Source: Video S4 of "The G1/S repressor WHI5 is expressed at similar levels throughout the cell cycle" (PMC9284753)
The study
The author tags the mRNA of WHI5, which encodes a repressor of the G1/S transition, and images it in single living Saccharomyces cerevisiae cells, without fixation or synchronization. Cell cycle stage is judged from cell size and budding.

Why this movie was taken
It shows the full reporter strain; companion videos show controls lacking the hairpin tag, the yeGFP or both. WHI5 carries 12 PP7 RNA hairpins, and a plasmid constitutively expresses PP7 coat protein fused to two yeGFPs. Coat protein binds the hairpins, so one mRNA can carry up to 24 yeGFPs; unbound fusion protein also fluoresces. Single grey panel: yeGFP fluorescence, brighter meaning more signal. Asynchronous log-phase cells in SC + 2% glucose, raw raster-scan time series (scanning Number and Brightness) of one optical section less than 0.8 µm deep, 488 nm excitation. Field 30 × 30 µm (256 × 256 pixels), 64 µs per pixel; the frame interval is not stated. No printed clock or scale bar.

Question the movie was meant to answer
How is the yeGFP signal distributed within cells, does it change between frames, and how does it compare among cells of different size and budding state?

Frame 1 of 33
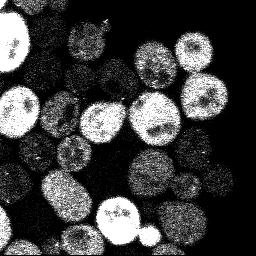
These budding yeast cells are caught at different points in their division cycle, from round unbudded cells to mothers carrying buds. From other work, Whi5 protein holds back the SBF transcription factor in G1 until G1 cyclin-Cdk activity relieves the block, letting the cell commit to S phase and budding. Here the question is where its mRNA lies and how it varies with cycle stage. PP7 coat protein-yeGFP binds hairpins on the WHI5 transcript, so one mRNA could appear as a bright speck, but unbound fusion protein fluoresces too.

In this opening state, most of the reporter is spread through the cytoplasm, and it is excluded from rounded or lobed compartments that are probably vacuoles. Its level differs enormously between neighbours of similar size. The companion strain without hairpins shows the same range, so the diffuse level reports coat-protein expression, probably plasmid copy number, rather than WHI5 mRNA. One mother and its bud are both saturated, so their levels cannot be compared; other budded cells are dim, so brightness does not simply follow cycle stage. A few dim cells contain small bright specks, one at the tip of a small bud. Equally dim cells of the no-hairpin strain almost lack them, so these specks need the hairpins and are probably tagged WHI5 mRNA. A bright free pool would hide similar ones elsewhere.

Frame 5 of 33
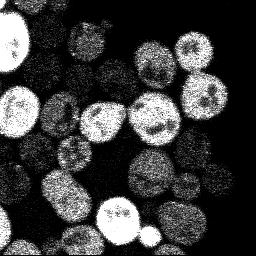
The bright specks in the dim cells turn over within a frame or two, as expected of small particles moving through the cytoplasm. The one at the bud tip is gone by the next frame, and others appear briefly in different dim cells, including at the edge of a cell near the centre now. Each scan takes at least 4.2 s and samples a slice under 0.8 µm deep. In other yeast work, PP7-tagged mRNA-protein particles had effective diffusion coefficients of about 0.04–0.05 µm²/s in glucose (PMC4811765), enough to move some tenths of a micrometre per scan, so leaving the plane is likelier than decay. This weakens any idea of stable anchoring at the bud tip.

The probable vacuoles also shift: one bright cell largely loses a dark lobe while a tapered cell nearby gains one. They may be drifting through the section or remodelling. Diffuse signal in unsaturated cells has already dimmed by about 5%, as it also does without hairpins, so bleaching is likelier than loss of coat protein. The large brightness differences between cells persist. Cells and buds show no visible growth over so short a time.

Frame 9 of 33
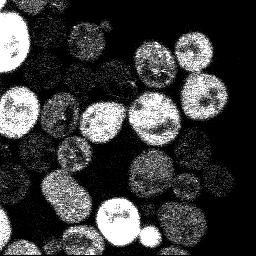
Small reporter particles keep moving through the dim cells, but some stay in view longer than I suggested earlier. In the very dim cell at the colony's left edge, one speck near the upper edge appears at similar positions over three scans and another persists for two. Both then give way to specks on the cell's other side, and by now few remain. This fits particles that pause, or repeatedly cross the thin section, though the scans cannot prove each is the same particle. The small bud also lights up again for one scan. Repeated visits rather than anchoring would explain that, and particles there could be entering from the mother or moving within the bud.

The probable vacuoles keep changing: lobes in the large bright central cell join into a band, while the tapered neighbour largely loses its dark lobe. Drift through the section or vacuole remodelling could do this. In a dim mother with a larger bud, a faint dark band runs along the mother to the neck and continues in the bud. It could be a vacuole being passed to the bud along the tract known from other work, or a nucleus stretched through the neck.

Bright cells stay bright and dim cells dim, without visible growth; their slow common dimming fits bleaching of a coat protein pool that is otherwise not seen to change.

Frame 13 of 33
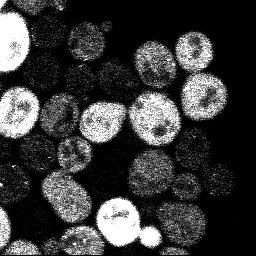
Reporter particles keep entering and leaving the imaged slice, and they are not confined to the dimmest cells. The very dim cell at the colony's left edge goes from almost none to several at once, mostly loses them a scan later, then shows a bright one at its edge. In the mother with the tiny bud, specks line the cell edge for one scan, and others appear at its base two scans later. A moderately bright cell loses the cluster beside its dark lobes. Such reversals within a few scans suit movement of hairpin-bearing RNA, probably whole WHI5 mRNA, through the section better than bursts of synthesis and decay. Specks occur in budded cells and in cells with no bud in view, giving no clear link to cycle stage.

In the large bright central cell, the dark band gathers into a compact, rounded patch with a smaller one beside it, probably vacuole lobes rearranging or drifting through the section. The dark band through the neck of the mother with the larger bud is still present. Brightness differences between cells persist while all unsaturated cells dim slowly, so the coat protein pools keep their ranking as they bleach.

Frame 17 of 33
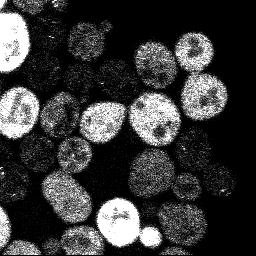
Particles carrying the reporter keep exchanging with the imaged slice, now in more of the dim cells. The left-edge cell loses nearly all its specks for two scans, then regains a few at its margin. Dim cells elsewhere, including the outermost one on the opposite side, show specks where there were almost none. Some appear as short dashes along the scan direction. Each line takes about 16 ms, so very fast particles could move off before the next line passed, but image noise is stretched the same way, so dash shape alone says little about their speed.

The small bud brightens again for two scans while its mother also shows specks, then fades to a diffuse level by now. Its recurrent visits support transient occupancy over firm anchoring, but a bias toward the bud remains possible.

Probable vacuoles keep shifting: patches in the bright left-hand cell become elongated bands, while lobes in the small cell beside the elongated one blur. The dark band through the neck of the mother with the larger bud becomes harder to see, as if that compartment were retracting, dividing or leaving the section. Cell-to-cell brightness differences persist through the slow bleaching.

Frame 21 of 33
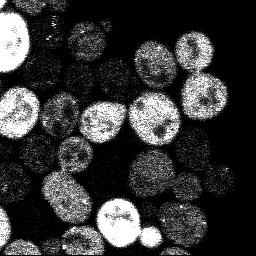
The reporter particles may now show even in moderately bright cells, so a stronger free coat-protein pool does not always hide them. In the oval cell beside the upper pair of bright cells, a bright spot lies at one edge, then at the base, then on the opposite shoulder in successive scans, and is gone by now. Base and shoulder lie about 4 µm apart, far for one mRNA particle within a scan at the mobility reported elsewhere (PMC4811765), so different particles entering the slice in turn are likelier. Cytoplasm squeezed between shifting vacuole lobes could add some patches, since no-hairpin cells of similar brightness show weaker, rarer ones.

The faint cell beside the saturated upper-left cell shows a few dashes, almost empties for two scans, then shows a column of dashes. These probably mark several particles, or one drifting along with the advancing scan. Specks lie about as often in the inner half of cells as in the outer half, which gives no sign of cortical tethering.

In the cell between the bright left-hand one and the tapered one, the single dark crescent separates into two rounded lobes, as a vacuole dividing or tilting through the section would do. Lobes separate and rejoin in the uppermost bright cell and sharpen again in the small cell beside the elongated one. The small bud stays diffuse, while its mother shows specks, adding no support for bud bias.

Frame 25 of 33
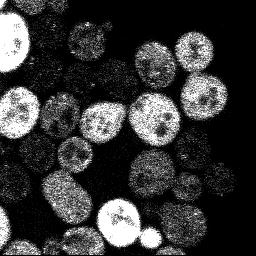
Several reporter particles probably share the oval cell beside the upper bright pair, rather than one circling it. Bright spots return first at one flank, then at the opposite lower margin, then in both the interior and the margin within one scan; an interior patch is still there now. Simultaneous spots favour different particles entering the slice in turn, some of them away from the cortex, though cytoplasm between vacuole lobes could make part of the interior patch.

The left-edge cell shows several bright specks for one scan, then only faint or marginal ones for three, while the faint cell beside the saturated one thins out and empties, regains dashes for one scan, then keeps few. Such independent fluctuations suit a few particles per cell moving through a thin section.

In the large bright cell, the two lower dark lobes join and then separate, yet both stay in view. Their unequal sizes fit vacuole lobes, slower than the particles, though without markers a nucleus cannot be excluded. The mother's specks shift from its base to its upper edge. Overall brightness ranking holds, so the coat protein pools still differ from cell to cell as they slowly bleach.

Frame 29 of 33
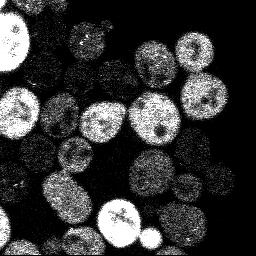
Reporter particles enter the mother cell's interior by now, lying as a short string where the previous scans showed mostly diffuse signal, while its small bud also holds a weak speck at its side. The bud had lit up two scans earlier without a comparable display in its mother, so their occupancy is not tightly coupled. The left-edge cell shows two specks, one of them bright, thins out to almost none over the next two scans, then regains several bright ones inside it. Such interior visits suit particles roaming the cytoplasm rather than held at the cortex. The string could be several particles or one moving along with the scan.

In the large bright cell, the smaller lower lobe fades progressively over the last three scans and is lost, while its larger neighbour stays without obvious enlargement. That gradual loss favours a vacuole lobe slipping out of the section over fusion with its neighbour. In the mother with the larger bud, the dark band through the neck has given way to separate dark patches in mother and bud, so the compartment that joined them has probably divided, retracted or left the section.

Brightness still differs greatly between cells of similar size without changing rank, consistent with cell-specific coat protein pools. Particle counts therefore cannot be compared fairly between dim and saturated cells.

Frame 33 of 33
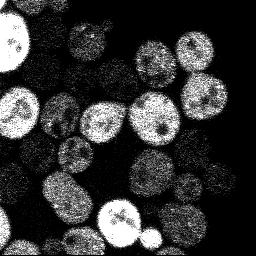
Reporter particles occupy the small bud for three consecutive scans, brightest at its outer edge just after the mother's interior string vanishes; in the next scan one speck lies in the bud and another at its neck. The bud then turns mostly diffuse and specks return to the mother. Passage through the neck in either direction could produce this order, but so could independent particles crossing the section. The longer stay keeps a bud bias possible without showing anchoring. Elsewhere, the oval cell turns nearly diffuse, then shows several specks at its margins and interior within one scan, too abruptly for new transcription to be the likely cause.

In the small upper-right cell, the elongated dark patch divides into two lobes, leaving mainly one by now, as a vacuole reshaping or shifting through the section would do.

By the end, cells keep their brightness ranking without visible growth, and speckling follows neither size nor budding in any obvious way. Unsaturated cells have dimmed by nearly a quarter since the start, just as no-hairpin cells do, so this is bleaching. Mobile particles over cell-specific coat protein pools explain these patterns. The no-hairpin strain almost lacks such particles, so they are probably tagged WHI5 mRNA, though hairpin-bearing RNA fragments would look the same.

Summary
Coat protein-yeGFP fills the cytoplasm of these yeast, except for probable vacuoles, at a level peculiar to each cell. A second population forms bright mobile specks. The companion strain without hairpins has the same diffuse filling and brightness range but, in equally bright regions, about twenty times fewer specks, so they depend on the hairpins and are probably tagged WHI5 mRNA. From other work, Whi5 restrains SBF until G1 Cdk activity releases it, but this movie tests neither Whi5 protein nor cell-cycle progression.

The pixel dwell gives at least 4.2 s per scan, so 33 frames span at least 2.2 minutes. A speck sits at the small bud's tip in frame 1, then disappears. Specks come and go in dim cells throughout, appear repeatedly in the moderately bright oval cell around frames 18–25, and occupy the small bud for three successive scans (29–31). Rapid reversals suit movement through a thin section better than synthesis and decay. Probable vacuole lobes rearrange more slowly. No cell visibly grows, and the brightness ranking holds while unsaturated cells dim by nearly a quarter, as in the no-hairpin strain, which marks bleaching.

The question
The movie answers this partly. Distribution is clear: a diffuse cytoplasmic pool plus sparse specks at cell margins, in the interior and in one small bud (frames 1, 9, 17, 25, 33). Over the dim cells, specks show little margin preference (56% lie in the outer half of the cell's area). Change is also clear: specks often differ between successive scans, while diffuse levels keep their ranking. Among cells, neither brightness nor speckling obviously follows size or budding. Similar-sized cells range from nearly dark to saturated, and specks occur in budded cells and in cells with no bud in view. Speckling is still uneven: the left-edge cell gave about 50 detections over the movie, another cell just as dim about 5. From other work, WHI5 mRNA is made mainly in S/G2/M (PMC13288135), but no cell is followed through its cycle, buds may lie out of plane and bright pools hide specks, so cycle dependence remains unresolved. Hairpin-bearing RNA fragments cannot be told from whole mRNA; a second-colour probe on the coding region would test this.

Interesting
1. The small bud repeatedly hosts specks (frames 1, 7, 15–16, 27 and 29–31), at roughly twice its mother's density per area, though specks are easier to detect in the dimmer bud. This could mean delivery or retention of mRNA there, or chance visits. Confidence in a bias is low, with one bud. Fast volumetric tracking in many buds, with no-hairpin and transport-mutant (*she2Δ* or *myo4Δ*) controls, would test it.

2. Coat-protein level differs greatly between neighbours, with and without hairpins. Plasmid copy number could explain this. The difference is certain; its cause is moderately likely. One mother and bud are both saturated and cannot be compared, and two unsaturated buds look dimmer than their mothers, perhaps because the section catches less of their cytoplasm. Genomic integration of the reporter should narrow the spread, and bleaching a bud would test exchange.

3. Dark compartments rearrange. In the large bright central cell, a band (frame 9) becomes a compact patch with a smaller one beside it (frame 17), two lobes (frame 25) and one (frame 33). In a mother with a larger bud, a dark band runs through the neck in about the first 13 scans and gives way to separate patches in mother and bud by the last 8. This could be the end of vacuole inheritance, a stretched nucleus dividing, or movement through focus. Vacuoles are usually inherited in small buds and the nucleus only when buds are nearly full-sized (PMC8627559). Change is certain; its cause is not. Vacuole-membrane and nuclear markers with z-stacks would separate these.

